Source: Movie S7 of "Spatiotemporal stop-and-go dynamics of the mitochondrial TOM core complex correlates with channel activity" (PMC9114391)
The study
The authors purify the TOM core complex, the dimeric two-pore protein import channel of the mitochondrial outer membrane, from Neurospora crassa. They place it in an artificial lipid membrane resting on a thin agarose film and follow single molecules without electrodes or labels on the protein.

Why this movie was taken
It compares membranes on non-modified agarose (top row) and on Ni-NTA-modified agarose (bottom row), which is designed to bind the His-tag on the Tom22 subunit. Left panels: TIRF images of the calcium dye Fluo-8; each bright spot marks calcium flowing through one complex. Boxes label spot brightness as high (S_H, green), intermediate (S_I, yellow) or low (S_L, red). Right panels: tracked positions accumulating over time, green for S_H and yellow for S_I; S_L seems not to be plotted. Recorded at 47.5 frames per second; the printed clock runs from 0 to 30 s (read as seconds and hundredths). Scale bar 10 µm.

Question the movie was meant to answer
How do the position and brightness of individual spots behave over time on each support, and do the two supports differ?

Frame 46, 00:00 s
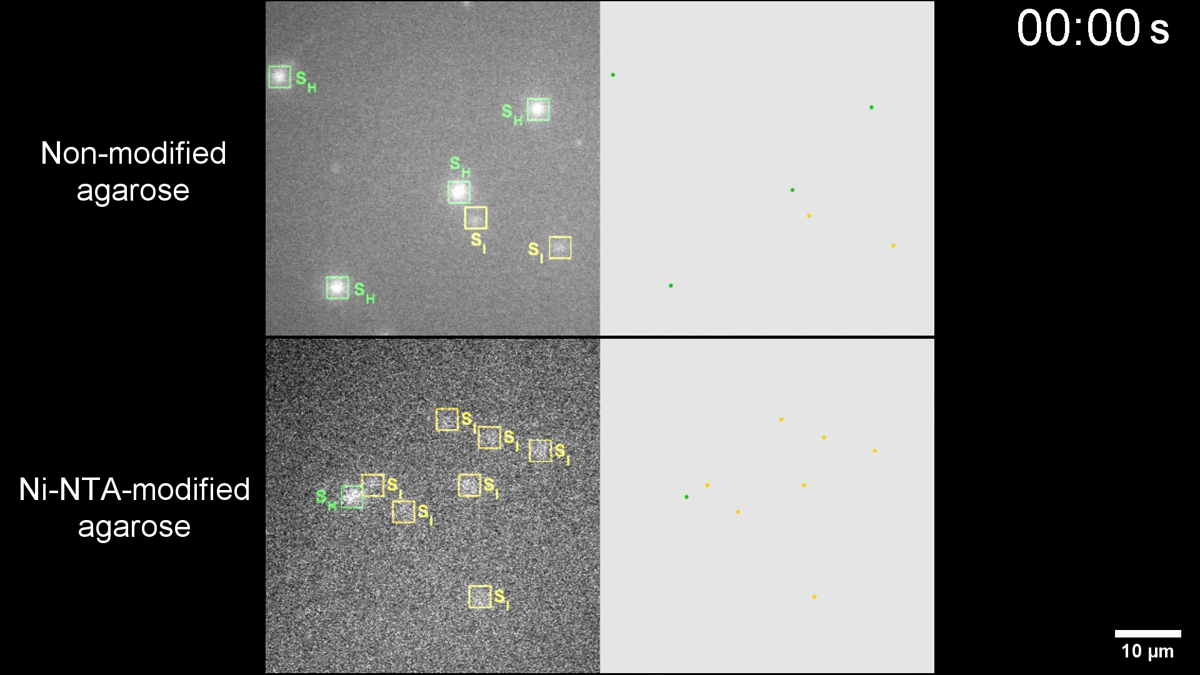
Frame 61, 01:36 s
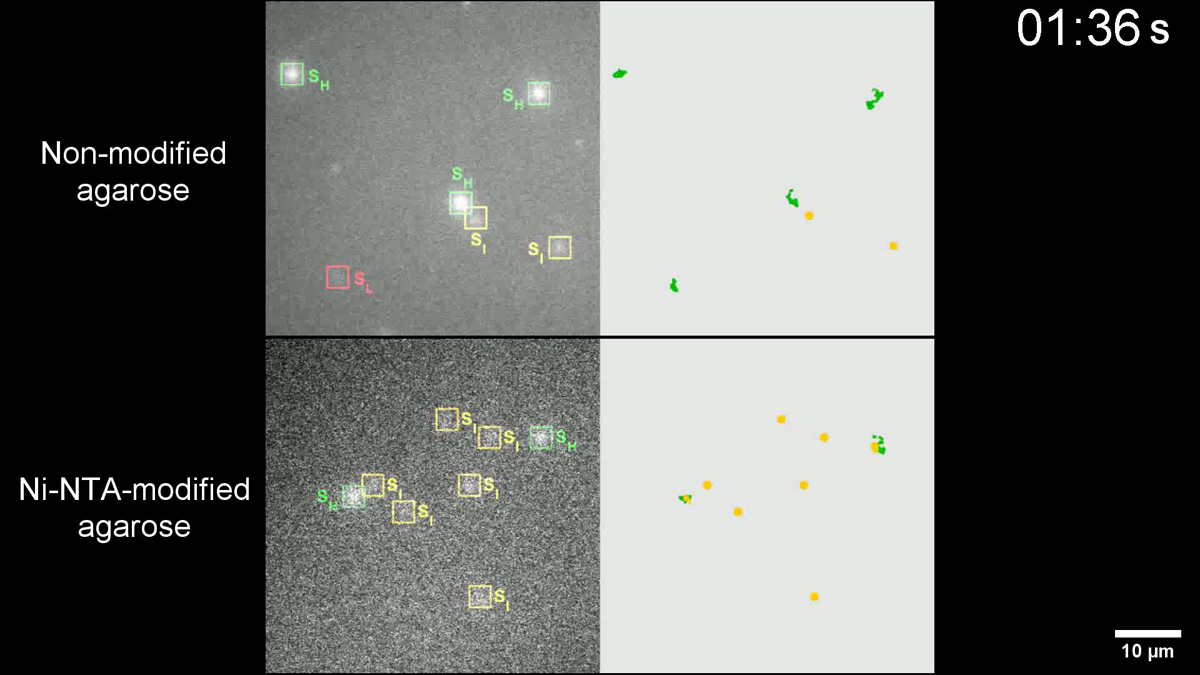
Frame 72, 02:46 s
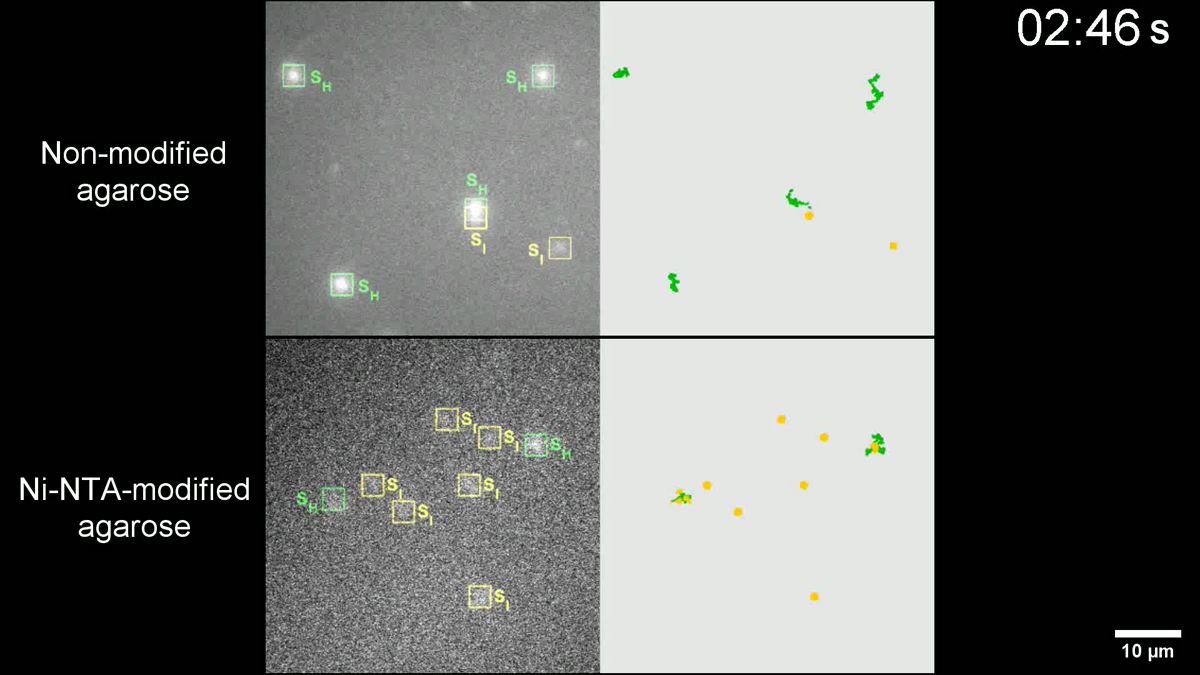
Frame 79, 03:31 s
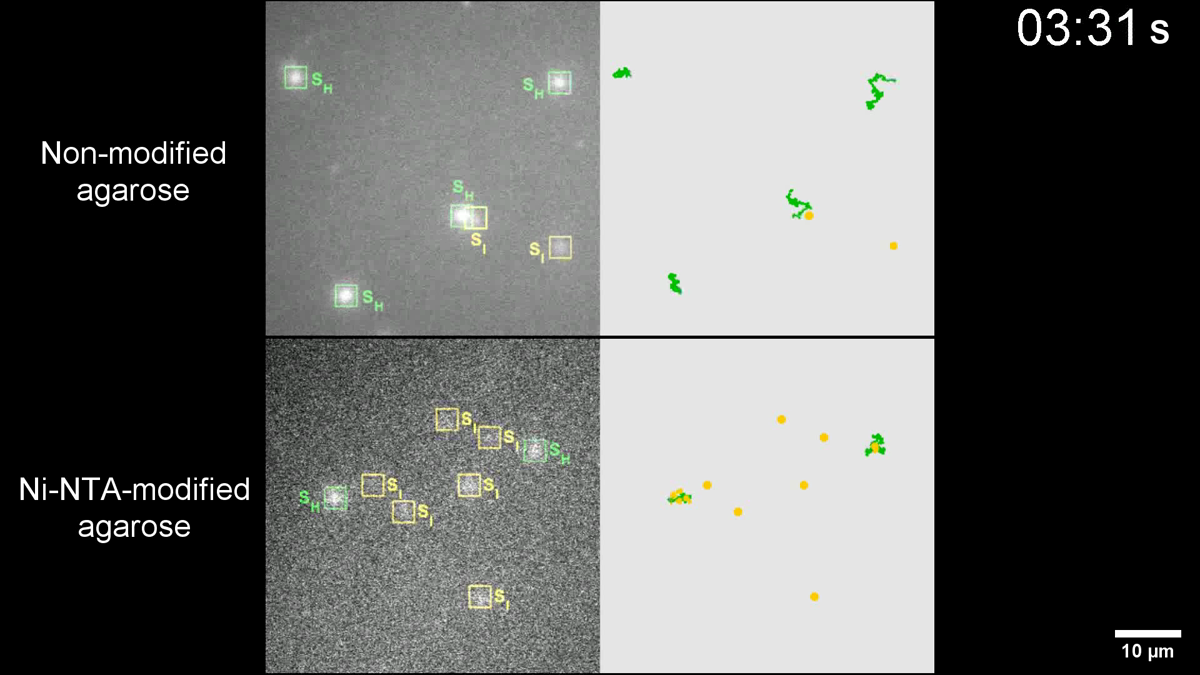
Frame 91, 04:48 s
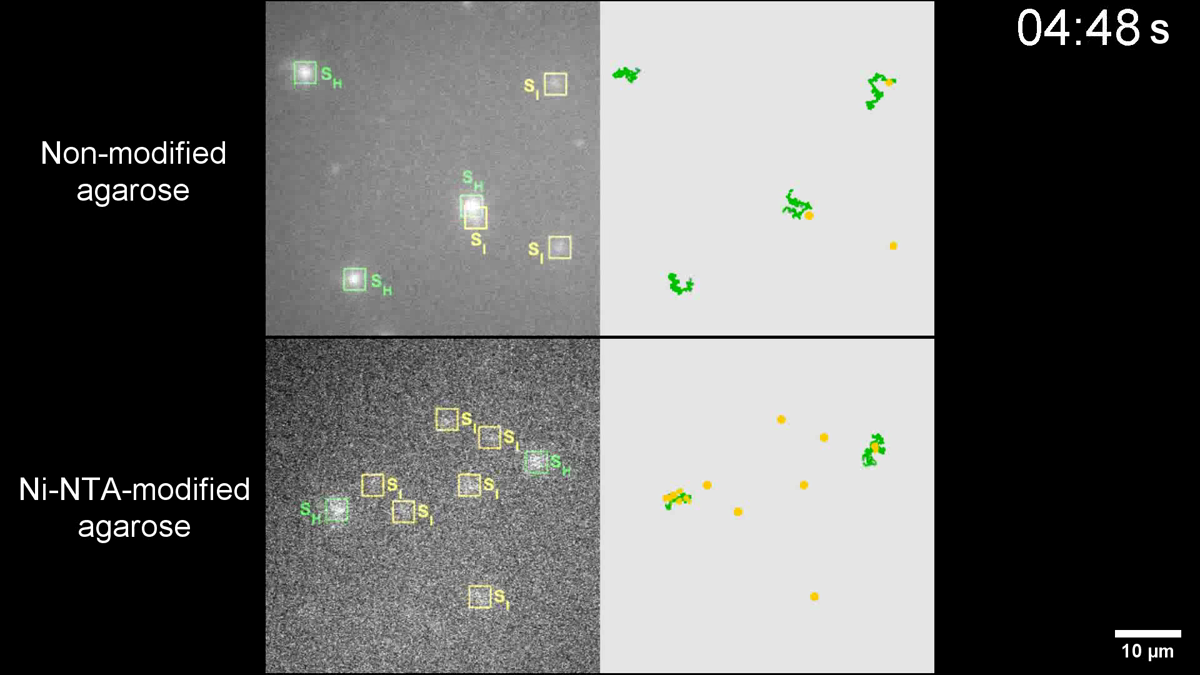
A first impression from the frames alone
Nickel seems to slow release of TOM complexes, while capture is about as frequent on plain agarose. Adding the intervals timed in my notes, plain agarose gives about 8 captures in roughly 65 complex-seconds of mobility and about 7 releases in roughly 115 complex-seconds of holding. Ni-NTA gives 2 or 3 stops in roughly 26 mobile complex-seconds and one clear release (loosening from 24:40) in roughly 195 held complex-seconds. Capture therefore looks similar (about 0.1 per second), while release looks about tenfold slower with nickel. Inference: a nickel-independent contact, possibly Tom22 with the gel, makes the first stop, and the His-tag bond prolongs it. Counts are tiny, there is one field per support, and the six Ni-NTA complexes already held at the start weight the release estimate.

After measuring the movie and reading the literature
Nickel's slow release reflects never-moving complexes
On nickel-coated gel, the apparent tenfold slower release of protein channels comes from 6 of 8 channels that never moved in 30 seconds, matching a tethered group the paper already reports, and two or three stops are too few to say whether nickel changes capture.

Two tests this claim needs could not be run: a tagless complex on both supports, and a range of nickel densities. Neither is in the movies. What follows rests on one field per support.

The question is whether nickel leaves the first stop of a TOM complex alone and only slows its release. I followed all 14 annotated complexes and checked the still ones in the pixels. The first reader's bookkeeping reproduces: plain agarose, 8 captures in 64.6 mobile seconds and 7 releases in 115 held seconds; nickel, 2-3 stops in about 26 mobile seconds and one release in about 196 held seconds. Pooled release differs about twelvefold (event p = 0.005; permuting molecules, p = 0.035). Counting brief nickel pauses by the rule used on plain agarose would narrow this to about threefold (hand arithmetic).

Of the nickel held time, 180 seconds belong to 6 of 8 complexes that were still at the first frame and never moved. Their capture was not seen, and 30 seconds cannot tell a slow bond from a permanent one. Among complexes seen both moving and held, plain releases at 0.082 per second and nickel at 0.064. The difference is gone, although one event leaves a several-fold effect possible. Against my reading, the never-moving fraction in this movie alone (6/8 v 1/6) is not significant (p = 0.10); the class difference rests on the paper's 83/123 v 18/64. Unboxed dim spots on plain agarose may shrink the contrast further.

That capture is unaffected is untested: the ratio could lie between 0.06 and 3.9. The paper leans the other way, with more switching in mobile complexes on nickel (5.3% v 2.3%), which its authors read as more effective trapping, though flicker and noise contribute. If a nickel-independent contact made the first stop, imidazole might be expected to leave it; 0 of 8 tracks in Movie S8 show a stop of about 1.5 s or longer in 142.8 seconds, where plain predicts about 15. That field may have been chosen for mobility, and imidazole could disturb the gel contact itself.

The best-supported account is the paper's own: a tethered class enriched on nickel, plus transient stops on either support. The text already states permanent anchoring, a second transient mode and prolonged closure, and Figures S3 and S9 plot individual holds of similar length on both supports. Only an explicit rate analysis is missing, and this movie is too small to supply it. Adding imidazole to plain agarose would test whether the short stops are also His-tag contacts.

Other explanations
1) Proposed: nickel-independent first contact, then a His-tag bond prolongs it; capture unchanged, release slowed. For: pooled release differs (molecule permutation p = 0.035); the paper says closure is significantly prolonged. Against: capture ratio CI 0.06-3.9, so 'similar' is untested. In mobile complexes Fig. 5d gives S_H<->S_I switching 5.3% on Ni-NTA v 2.3% on plain, read by the authors as more effective trapping; S_I occupancy is no higher (medians about 18% v 26%, read by eye). That count mixes flicker and lower signal-to-noise. S8: 0 stops of about 1.5 s or longer in 8 tracks (142.8 s) where plain (7 in 64.6 s) predicts about 15; but 300 mM imidazole may disturb the agarose contact too. About 15% likely.
2) Nickel also raises capture. For: Fig. 5d; the paper's D(S_H) is 0.34 on Ni-NTA, 0.85 on plain, 1.35 with imidazole (um2/s); mine 0.62-0.77 (2 complexes), 0.74-1.28 (5), 1.39 (S8), so the ranges on the two supports touch. Against: no capture excess in this movie by the first reader's counts. Compatible with the best explanation.
3) Selection and annotation: one field per support, unboxed dim spots on plain, noisier Ni-NTA images, pause rule, one dark complex. Certainly contributes to the size of the ratio; how much is not measured.

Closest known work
PMC9114391 (source, opened): same movie, same two capture modes, same conclusion that nickel prolongs arrest; gives class fractions and transition probabilities instead of kinetic rates, so only the rate bookkeeping is left as new, and this movie is too small to supply it. PMC12648644 (passages opened): simulations with Tom22 restrained to mimic agarose contact; pore closure, not binding kinetics. PMC4625048 (abstract only): His6-eGFP on Ni-NTA lipids, another system. Searches in checks showed no separate dwell-time study of TOM on Ni-NTA.

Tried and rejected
First tracking pass let two moving boxes jump to fixed neighbours; corrected by masking. The S3 tracker failed the same way (its early 'still' interval conflicts with the paper's 11-17 s stop) and is discarded. S8 stillness was checked at matched sampling: 7-point window and 0.19 um threshold, plain S7 complexes still 52% of the time, S8 0%; a 3-point window gives 0.8% in S8 v 57%, so brief stops remain possible. The threshold is less sensitive on Ni-NTA (c passes 12% of the time although held for about half); the S8 minimum spread (0.46 um) also clears a 0.40 um cut, which c passes 51% of the time. S8 tracks are 85-100% detected and those that end do so near a field edge. The averaged S8 images have weak maxima that I did not resolve into tracks or immobile spots.

